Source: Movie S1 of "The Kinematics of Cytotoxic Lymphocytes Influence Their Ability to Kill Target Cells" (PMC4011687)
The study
The authors co-culture mouse cytotoxic CD8+ T cells with primary mouse keratinocytes (skin cells) and use long time-lapse imaging to study T cell movement, contacts with targets and target cell death.

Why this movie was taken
It is a close-up confocal example of the co-culture assay. Keratinocytes from B6 mouse pups (unlabelled, seen in brightfield) are the targets, loaded with SIINFEKL peptide; the caption says the T cells were loaded, probably a slip. The T cells come from EGFP+ OT-1 mice, whose T cell receptor recognises this peptide; EGFP is green. A cell-permeable dye in the medium (SR-FLIVO) turns red where caspase-3 is active, a sign of apoptosis. Cultures can contain a few fibroblasts. Single panel: brightfield and fluorescence overlay, projection of five 2 µm confocal sections, ×25 objective. The printed clock runs 0:00:00 to 31:30:00 (h:min:s), about 15 min per frame over 127 frames; the caption says 12 min. The bar is labelled 5.00e4 um, apparently a unit error; the related figure gives 50 µm.

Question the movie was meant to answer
How do the T cells interact with the keratinocytes over time, and does caspase-3 activation appear, in which cells and when?

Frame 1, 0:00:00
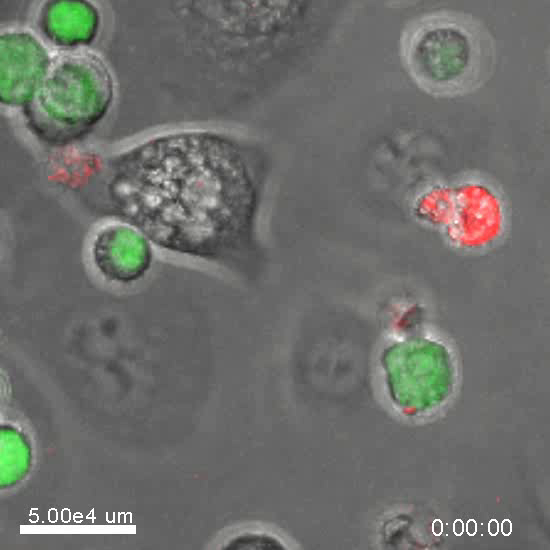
This co-culture tests how cytotoxic T cells find and kill skin cells. The keratinocytes from B6 pups should present the loaded SIINFEKL peptide on the MHC class I molecule H-2Kb, which the OT-1 receptor of the EGFP+ T cells recognises. In other systems, recognition makes a T cell stop, adhere and polarise its granules, releasing perforin and granzymes at the contact; Fas ligand can also act. Either route can activate caspase-3 in the target, which SR-FLIVO would report. The movie asks whether contact leads to that signal, in which cells, and after how long.

At the start, T cells are already near or on their targets. One touches the flank of a thick, granular, vesicle-filled cell, probably a keratinocyte, and others cluster by its tapered end. This cell is still attached and its body is essentially SR-FLIVO negative, so caspase-3 is not detectably active there, although its vacuolated look may mean stress or differentiation. Flatter neighbours with visible nuclei remain spread. Death has already occurred elsewhere: a compact, lobed, EGFP-negative body is strongly SR-FLIVO positive, and weaker positive debris lies beside some T cells. Whether these remains came from keratinocytes or from T cells that lost EGFP cannot be told, and one frame cannot show which contacts are stable.

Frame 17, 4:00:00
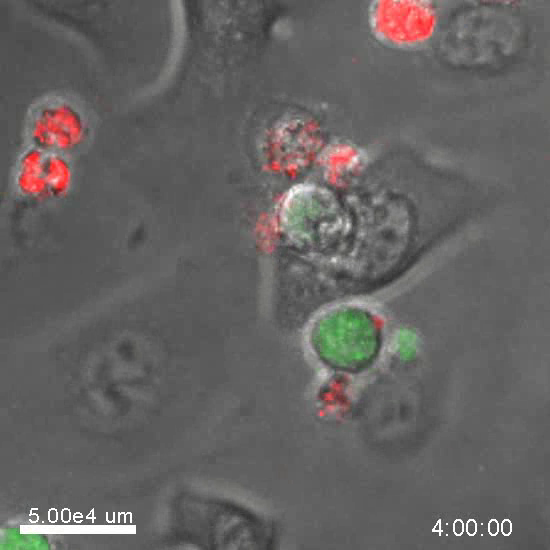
T cells, not their target, die first. Two EGFP+ cells clustered at the granular keratinocyte's tapered rear are probably lost. One carries its first SR-FLIVO specks at 1:30 while its EGFP dims; by 1:45 its place holds a small, EGFP-negative, speckled body that grows more strongly positive. Caspase-3 activation followed by membrane rupture would explain that order. A second, smooth and bright at 3:00, is replaced by 3:15 by a speckled body beside a faint, empty ghost. Neither death's trigger is visible; activation-induced death is one possibility.

The keratinocyte survives and crawls roughly 80 µm by the printed bar while a flat neighbour's nucleus hardly moves. That distance may be too large, because the T cells then measure 20 to 30 µm, and this assay elsewhere counts T cells as under 10 µm (PMC5814191). It flattens, loses much of its vesicle-filled look and shows a clear nucleus without SR-FLIVO signal in its body, which weakens the stress reading.

One T cell touches its rear by 0:45 to 1:15 and is carried along, suggesting firm adhesion. Its EGFP fades from 2:45, but its outline stays round and refractile, so it may have left the confocal sections. From about 3:00 another EGFP+ cell lies against the keratinocyte's opposite margin.

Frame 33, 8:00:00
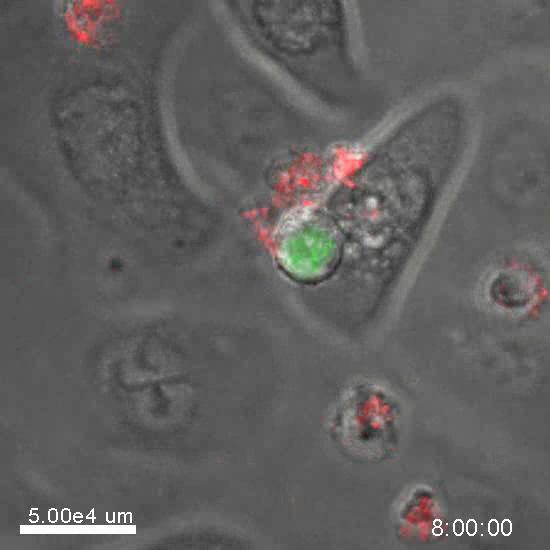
Another T cell probably dies, and its membrane fails before SR-FLIVO becomes clear. The EGFP+ cell lying against the keratinocyte's margin shrinks, sheds granular and EGFP+ fragments at 5:00 and turns irregular and vacuolated by 5:30. It then separates, smooths over and nearly doubles in area between 6:15 and 7:30 as its EGFP pales. Its EGFP disappears within 15 minutes, by 7:45, leaving a granular body in a pale ghost that only now carries patchy SR-FLIVO signal. Blebbing, swelling and lysis in that order fit apoptosis ending in secondary necrosis, though dye trapped in a ruptured cell could give the late signal. Some unlabelled positive remains may therefore be former T cells. What killed it is unknown; activation-induced death or cytokine lack are possible.

The T cell on the keratinocyte's rear stays attached, and its EGFP is brighter again by 8:00, so its dimming was probably a shift through the confocal sections.

The keratinocyte remains spread and reshapes its margin. Refractile vesicles build up around its nucleus, and after a positive fragment overlaps it at 4:45, only small SR-FLIVO specks remain there. It is probably taking up apoptotic debris, though the specks could lie on its surface; caspase-3 activation throughout the cell is not evident.

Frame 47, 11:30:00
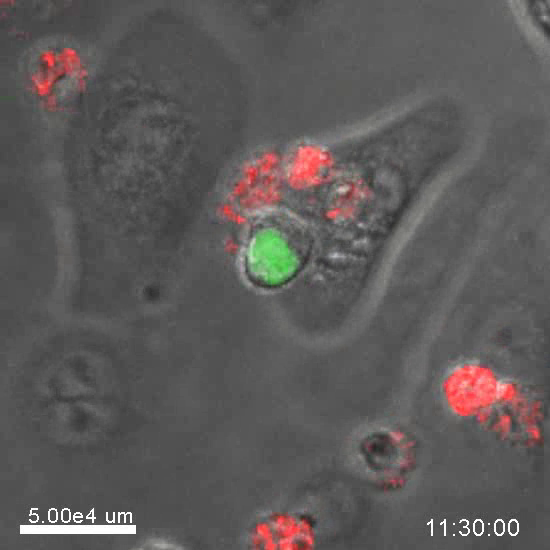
The granular keratinocyte survives more than ten hours after a T cell first reached its rear. It stays spread and reshapes its edge, with no SR-FLIVO signal throughout its body. Stable adhesion has therefore not led to visible killing. Weak receptor signalling, lost peptide or a resistant target could each explain this.

The attached T cell keeps its EGFP, so its membrane is probably intact. By 11:30 its EGFP is brighter and off-centre within a larger, clear-rimmed outline. The T cell may be contracting, or the keratinocyte may be partly enclosing it; these optical sections cannot decide.

Beside the keratinocyte's nucleus, SR-FLIVO specks grow into a vesicular cluster from 9:15 onward. Its confinement supports debris in phagosomes better than caspase-3 activation across the cell, although local activation or debris lying on top remains possible.

The suspected T cell corpse becomes more strongly positive by 8:30. It and a ring-like body then travel tens of micrometres, probably carried by migrating flat cells. A compact, strongly positive body enters at 9:45 already EGFP-negative, so its origin is unknown.

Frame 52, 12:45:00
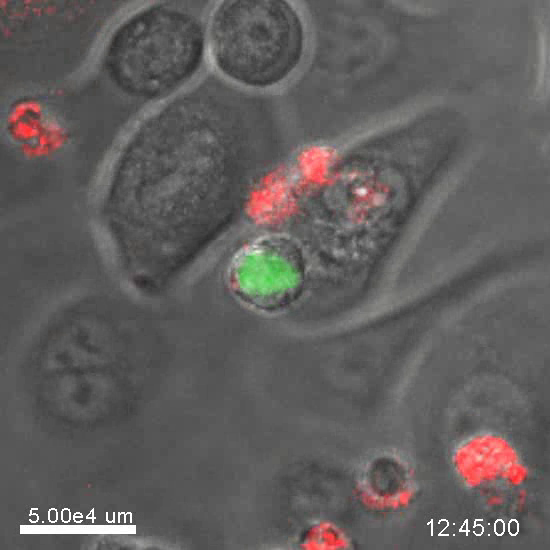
The granular keratinocyte survives another 75 minutes with its T cell attached, still without SR-FLIVO signal throughout its body. The T cell shifts outward until it bulges from the keratinocyte's edge, which fits surface adhesion better than full enclosure. Its EGFP persists, but it forms a compact body within a rounder, granular rim that carries a few SR-FLIVO specks. The T cell may be shrinking or vacuolating, or debris may be sticking to it.

The bigger change is in a flat neighbour with no visible T cell contact: its sides draw in and its outline brightens as it thickens into a compact spindle. It stays SR-FLIVO negative, so partial detachment or migration is likelier than killing. Two EGFP- and SR-FLIVO-negative cells come to lie against it, the first from 11:45 to 12:00 and the second by 12:15 to 12:30. The first stays a smooth, refractile sphere and is probably a loosely attached keratinocyte; mitotic rounding is possible, but no division is seen. The second sits within a broader, paler margin, so it may be the thick centre of an attached cell.

The brightest corpse drifts unsteadily beside a flat cell's nucleus, supporting carriage by that cell.

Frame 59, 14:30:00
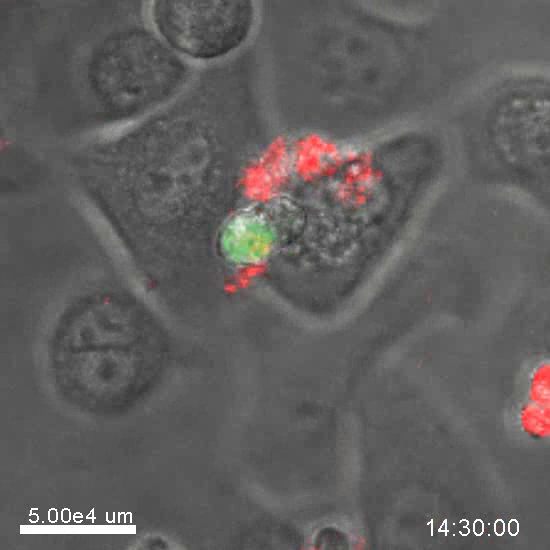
The attached T cell changes shape repeatedly but is not shown to be dying. From 13:00 to 13:15 a clear, EGFP-free lobe stands beside its EGFP-bright part; it rounds again at 13:30, then becomes irregular and lengthens by 14:15, with an EGFP-free part again beside it at 14:30. Its EGFP dips at 13:45 and largely recovers by 14:15, so movement through the confocal sections explains the paling better than membrane rupture. SR-FLIVO specks lie at its rim by 13:30 and overlap its EGFP from 13:45, while positive debris builds up along its outer side. Caspase-3 activation inside the T cell would explain this, but debris lying above or below it would look the same in this projection.

The keratinocyte stays attached and without SR-FLIVO signal throughout its body. Its perinuclear cluster strengthens but remains confined, which still fits engulfed debris.

The compact flat neighbour spreads again into a broad triangle with a clear nucleus, so its earlier thickening was a reversible shape change, not early death. The brightest corpse moves away together with the flat cell's nucleus, strengthening the case for carriage. The positive pair appearing at 14:30 may be new, or that corpse displaced.

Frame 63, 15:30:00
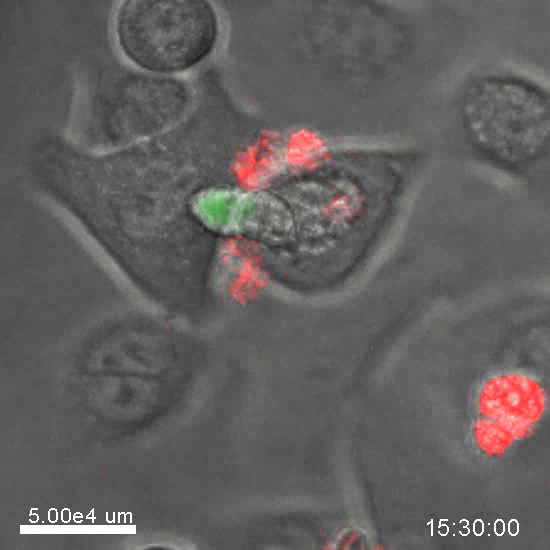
The attached T cell looks alive and possibly motile. It is compact and refractile at 14:45, then elongates by 15:15, and by 15:30 its EGFP-bright end pushes outward over the flat neighbour. The SR-FLIVO specks that overlapped it are gone by 15:00 while positive material gathers just outside it, so they were more likely debris on or near its surface than caspase-3 activation inside it. The granular, EGFP-free body behind it could be its own out-of-plane rear, a bleb or keratinocyte material.

The keratinocyte stays spread without whole-cell SR-FLIVO signal. Its perinuclear cluster shrinks by 15:30, perhaps through degradation of engulfed debris or movement out of the sections.

The large, lobed positive corpse moves inward as a granular perinuclear region appears beside it, which again fits carriage by a flat cell. The rounded cell above has stayed round for hours, making mitosis unlikely.

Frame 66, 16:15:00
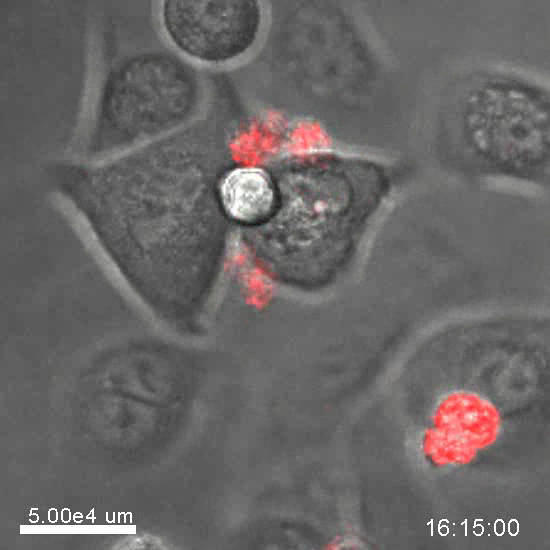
The attached T cell rounds up abruptly and loses detectable EGFP. Its elongated, outward-pushing shape shortens by 15:45 as EGFP pales, and a small fluorescent patch remains at 16:00. By 16:15 a single round, highly refractile, EGFP-negative body sits at the same border between the keratinocyte and its flat neighbour. The granular, EGFP-free part has merged into this outline, so it was probably the T cell's own rear. Membrane leakage could explain the loss, but so could rounding upward out of the confocal sections; its EGFP has faded and returned before. Without SR-FLIVO signal, caspase-3-dependent death is not shown.

The keratinocyte draws in its far tip and lower margin but stays attached. Its perinuclear signal shrinks to one small spot, again favouring confined debris over cell-wide caspase-3 activation. The margin change may be ordinary reshaping.

Below, a flat cell advances, its nucleus coming into view behind the lobed corpse as both move the same way, strongly supporting carriage by that cell.

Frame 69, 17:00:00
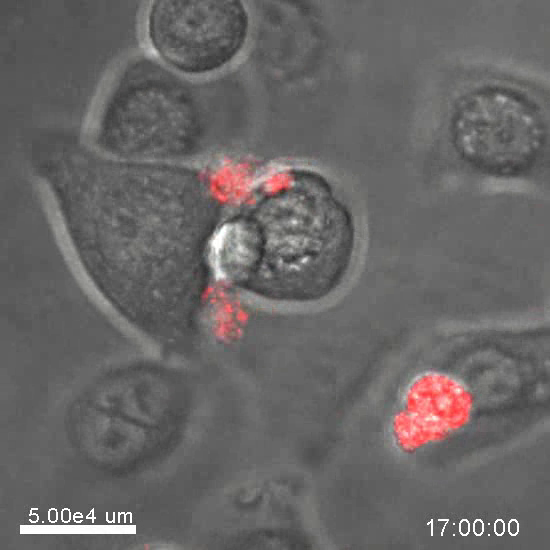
The granular keratinocyte is now contracting, its strongest shape change since it spread hours ago. The pointed far tip is withdrawn within 15 minutes, by 16:30, and the cell becomes a smooth, thick dome with a bright rim. By 17:00 its margin is slightly lobed and refractile vesicles obscure the nucleus. Increased actomyosin tension with loss of far-edge adhesions would explain this. It could be early injury following prolonged T cell contact, but the body stays SR-FLIVO negative and even the perinuclear spot disappears by 16:30. The flat neighbour's earlier reversible contraction is a reason for caution.

The attached T cell stays refractile and without detectable EGFP for 45 minutes. Its sharp, complete outline differs from the pale, speckled ghosts left when other T cells lost their EGFP, so it has more likely risen out of the confocal sections than ruptured, though slow leakage cannot be excluded. It has no clear SR-FLIVO signal of its own; the positive debris stays beside it. It remains wedged between the two cells and moves with them, so adhesion persists. The flat neighbour stays spread.

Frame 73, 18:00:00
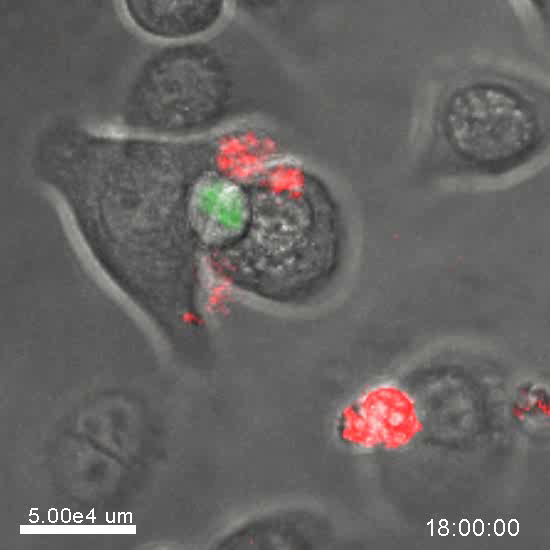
The attached T cell is probably still intact: EGFP returns strongly at 18:00 inside the same round, refractile outline, after only a faint trace at 17:15 and 17:45. A cell that had leaked its EGFP would hardly regain it this fast, so the rounded cell had more likely risen out of the confocal sections. It changes from irregular to round by 17:30 and shifts along the border between the keratinocyte and its flat neighbour without letting go.

The keratinocyte stays contracted for the whole hour, but its contraction does not progress to blebbing or fragmentation. Its lobed margin smooths, and SR-FLIVO signal remains in debris at its edges, so caspase-3 activation across the cell is still not evident. Tension or partial detachment fits better than execution-phase apoptosis.

The flat neighbour remains spread and reshapes its corners. The lobed corpse keeps pace with the lower flat cell's nucleus, continuing its apparent carriage.

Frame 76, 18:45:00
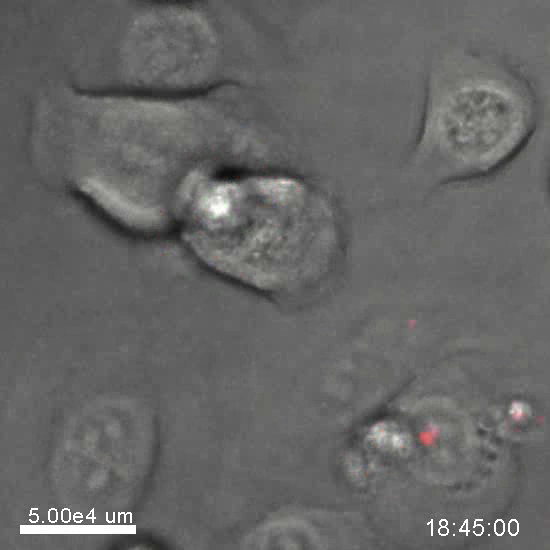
The flat neighbour makes the main real change, withdrawing its long lower tip between 18:15 and 18:30 and leaving a blunter margin. Probably its adhesions there released under actomyosin tension; SR-FLIVO-positive debris at that edge is drawn in toward the T cell contact, suggesting it was stuck to the retracting cell. Its body remains SR-FLIVO negative apart from a small spot at 18:30, and it has contracted reversibly before, so this is not evidence of killing.

The T cell stays round, EGFP-positive and wedged against the keratinocyte through 18:30. The keratinocyte slants and lengthens slightly without blebbing; a few perinuclear specks return, again fitting confined debris.

At 18:45 EGFP and most SR-FLIVO signal vanish together as contrast reverses in every cell, so the focus shifted; neither T cell rupture nor corpse clearance is shown. The lower flat cell's nucleus stays visible in brightfield, which has a far deeper focus than the confocal sections, so this does not tell whether its corpse lies on top of it.

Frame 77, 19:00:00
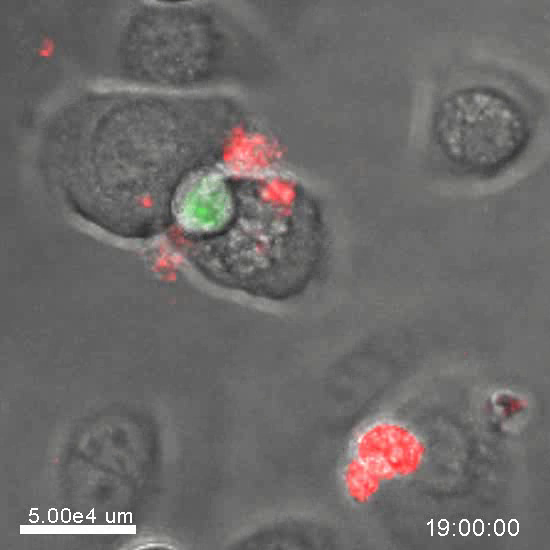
The T cell is still EGFP-positive and attached, so the lost signal at 18:45 was a focus effect and not membrane rupture. With focus restored, it is round and refractile, wedged between the contracted keratinocyte and its flat neighbour, with no SR-FLIVO signal overlapping its EGFP. That argues against detectable caspase-3 activation inside it.

The keratinocyte remains compact and full of vesicles, but its outline is smooth and most of its body is SR-FLIVO negative. A compact positive patch overlaps its upper margin and a few specks lie among its vesicles, while larger speckled deposits sit outside, at both ends of the T cell contact. Trapped or engulfed debris explains this pattern better than cell-wide caspase-3 activation, although local activation under the patch cannot be excluded. The flat neighbour also stays intact, with a clear nucleus and one isolated spot.

The lower flat cell still has the lobed corpse against its nucleus, confirming that the corpse was not cleared.

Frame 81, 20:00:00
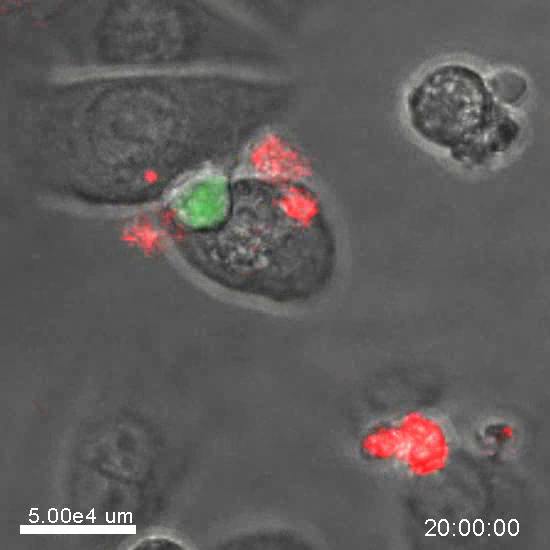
A cell apart from the T cell pair, probably a keratinocyte, begins violent blebbing and may be dying. Until 19:00 it was attached: a thick, granular centre on a broader, angular skirt, whose corners show clearly at 18:45. By 19:15 the skirt is gone and the cell is ringed by membrane folds and bulges. By 19:30 it has contracted, and it then keeps a cluster of dark blebs on one side, with one large clear bleb by 20:00. Strong cortical contraction that releases adhesions and detaches membrane from actin would produce this; in apoptosis, caspase-cleaved ROCK1 drives such contraction and blebbing (PMC8087448). Yet the cell has no SR-FLIVO signal, so caspase-3 activation is not shown: the dye may lag, the cell may sit above the confocal sections, or death may take another route. No T cell touches it here, though earlier contact cannot be excluded.

The long-contacted keratinocyte does not bleb. Its perinuclear SR-FLIVO specks strengthen at 19:30 and then fade, staying confined. Its T cell remains EGFP-positive and changes from round to wedge-shaped by 20:00, while the flat neighbour spreads.

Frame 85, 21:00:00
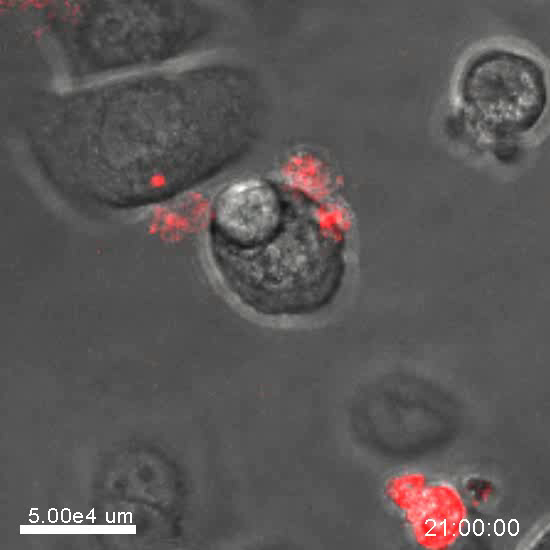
The keratinocyte and its flat neighbour part, and the T cell stays with the keratinocyte, so its adhesion is probably stronger on that side. Wedge-shaped at 20:00, it is irregular and ridged at 20:30, and by 21:00 is round and overlaps the keratinocyte as a gap opens behind it. Its EGFP disappears at 20:30, returns at 20:45 and disappears again. Rolling or climbing out of the confocal sections explains this reversal better than rupture, and no SR-FLIVO signal appears inside it.

The keratinocyte becomes shorter and rounder, and the positive patch that overlapped it now straddles its edge, favouring debris stuck on its surface. Its body shows no cell-wide caspase-3 signal and no blebbing. The neighbour also rounds its margin, consistent with both cells losing their shared attachment.

The separate blebbing cell retracts its large bleb by 20:30 and makes another by 20:45. It therefore still has an active cortex, so death is not established. Below, the lobed corpse moves off beside a faint nucleus on its far side, still visible at 20:00 to 20:30, so its carriage probably continues. A different flat cell behind it thickens into a dark-rimmed oval by 20:30 and is left in place.

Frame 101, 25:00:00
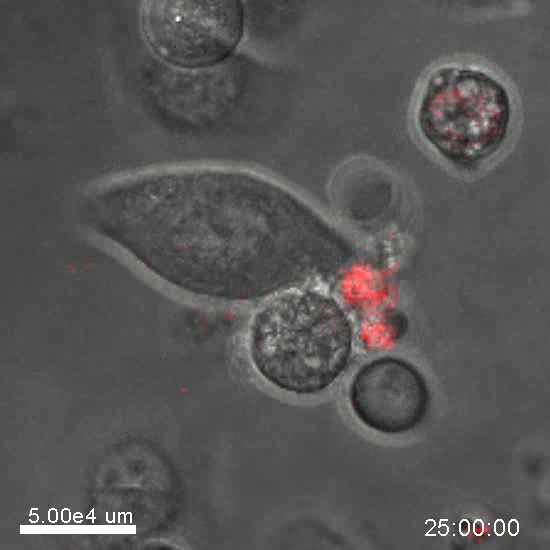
The long-contacted keratinocyte fails abruptly, about 20 hours after a T cell first reached it. Smooth at 21:00, it is ringed with blebs by 21:15, and by 21:45 it is a coarse, granular sphere trailing chains of clear lobes. By 22:15 to 22:30 these have become smooth, drifting spheres, most likely giant blebs where membrane swelled away from failing cortex. It is probably dying, yet SR-FLIVO shows only a few stray specks inside through 25:00. Caspase-3 activity may be late or weak; in this group's similar assay a caspase-3 inhibitor stopped death of ordinary keratinocytes (PMC5814191), so a caspase-3-independent death is less expected but possible. The earlier contraction may have been early injury.

The T cell outlasts the blebbing by nearly two hours. It stays beside the sphere with pale, patchy EGFP until 23:00; by 23:15 its EGFP and outline are gone and pale granules lie in its place, so it probably ruptured. SR-FLIVO overlaps it from 21:45, but similar positive clumps persist outside afterwards, so adhering debris may explain that signal.

The separate blebbing cell gains specks by 23:00, widespread by 25:00, which supports apoptosis. A flat cell below, already oval, rounds into a smooth, SR-FLIVO-negative sphere by 22:30. The flat neighbour stays spread and elongates.

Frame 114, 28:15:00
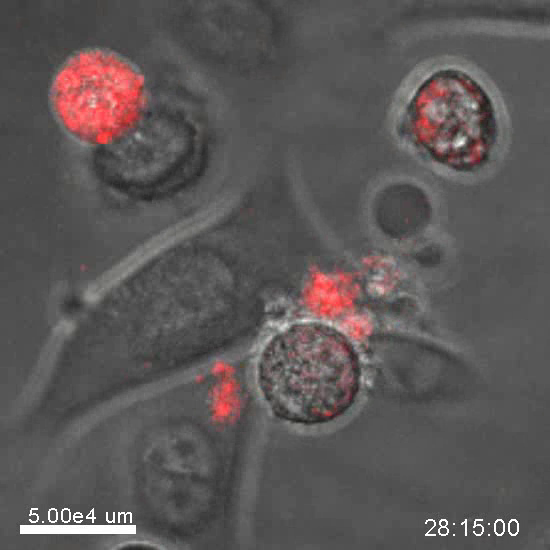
A rounded cell apart from the keratinocyte pair, probably a loosely attached keratinocyte, turns on SR-FLIVO signal quickly and throughout its body. It is in focus yet negative at 25:45, speckled across by 26:00, positive over nearly its whole area by 26:15, and keeps brightening until about 27:15. This is the movie's clearest case of cell-wide caspase-3 activation, though dye retention after membrane damage is possible. It stays smooth and round without visible blebbing. No EGFP+ T cell is visible, so earlier contact, soluble factors or death from poor attachment remain possible.

The long-contacted keratinocyte behaves differently: it remains a granular sphere and gains only scattered and rim-associated specks by 27:45 to 28:15, still modest support for caspase-3. The clear blebs beside it drift away, fitting detachment. The earlier blebbing cell becomes more positive.

Two other cells clearly survive beside it. The smooth sphere below is a whole living cell: after about four hours of rounding it flattens from 26:30 and by 27:30 is a thin, spread cell with a visible nucleus. It has not divided, so temporary detachment explains its rounding better than mitosis, and it stays SR-FLIVO negative. The flat neighbour spreads broadly with a clear nucleus and no whole-cell signal.

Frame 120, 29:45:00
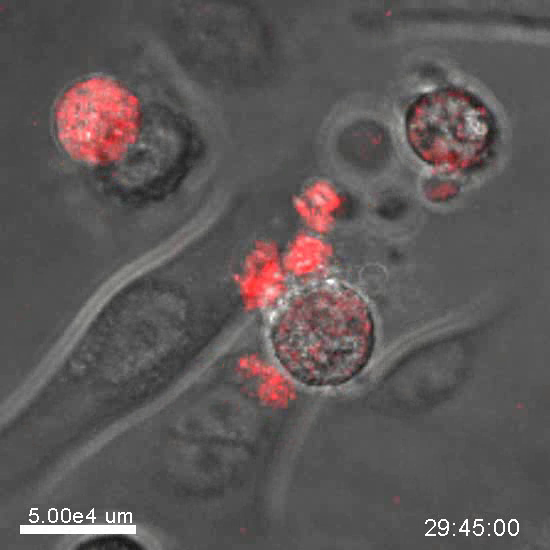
The long-contacted keratinocyte's SR-FLIVO signal is becoming more general, strengthening the case that it is dying with some caspase-3 activity. Specks that were scattered and partly at the rim at 28:15 spread across most of its granular body by 29:15 to 29:45. The signal is still far weaker than in the separate strongly positive cell, so slow activation, dye uptake through a damaged membrane or debris lying on it all remain possible. It stays spherical and does not fragment.

Two bodies beside it brighten faster: one pale and patchy at 28:15 is strongly positive by 29:00, and a smaller one fills in too. They lie where its detached blebs drifted, across from the pale granules left at the T cell's last position, so keratinocyte fragments are likelier than T cell remains, though neither is shown.

The earlier blebbing cell forms new buds from 29:00, and by 29:45 a positive lobe lies at its edge, probably an apoptotic body. The remaining large clear bleb jumps about 40 µm by the printed bar after 29:30, confirming that it is loose. The flat neighbour narrows but keeps a clear nucleus and no whole-cell signal.

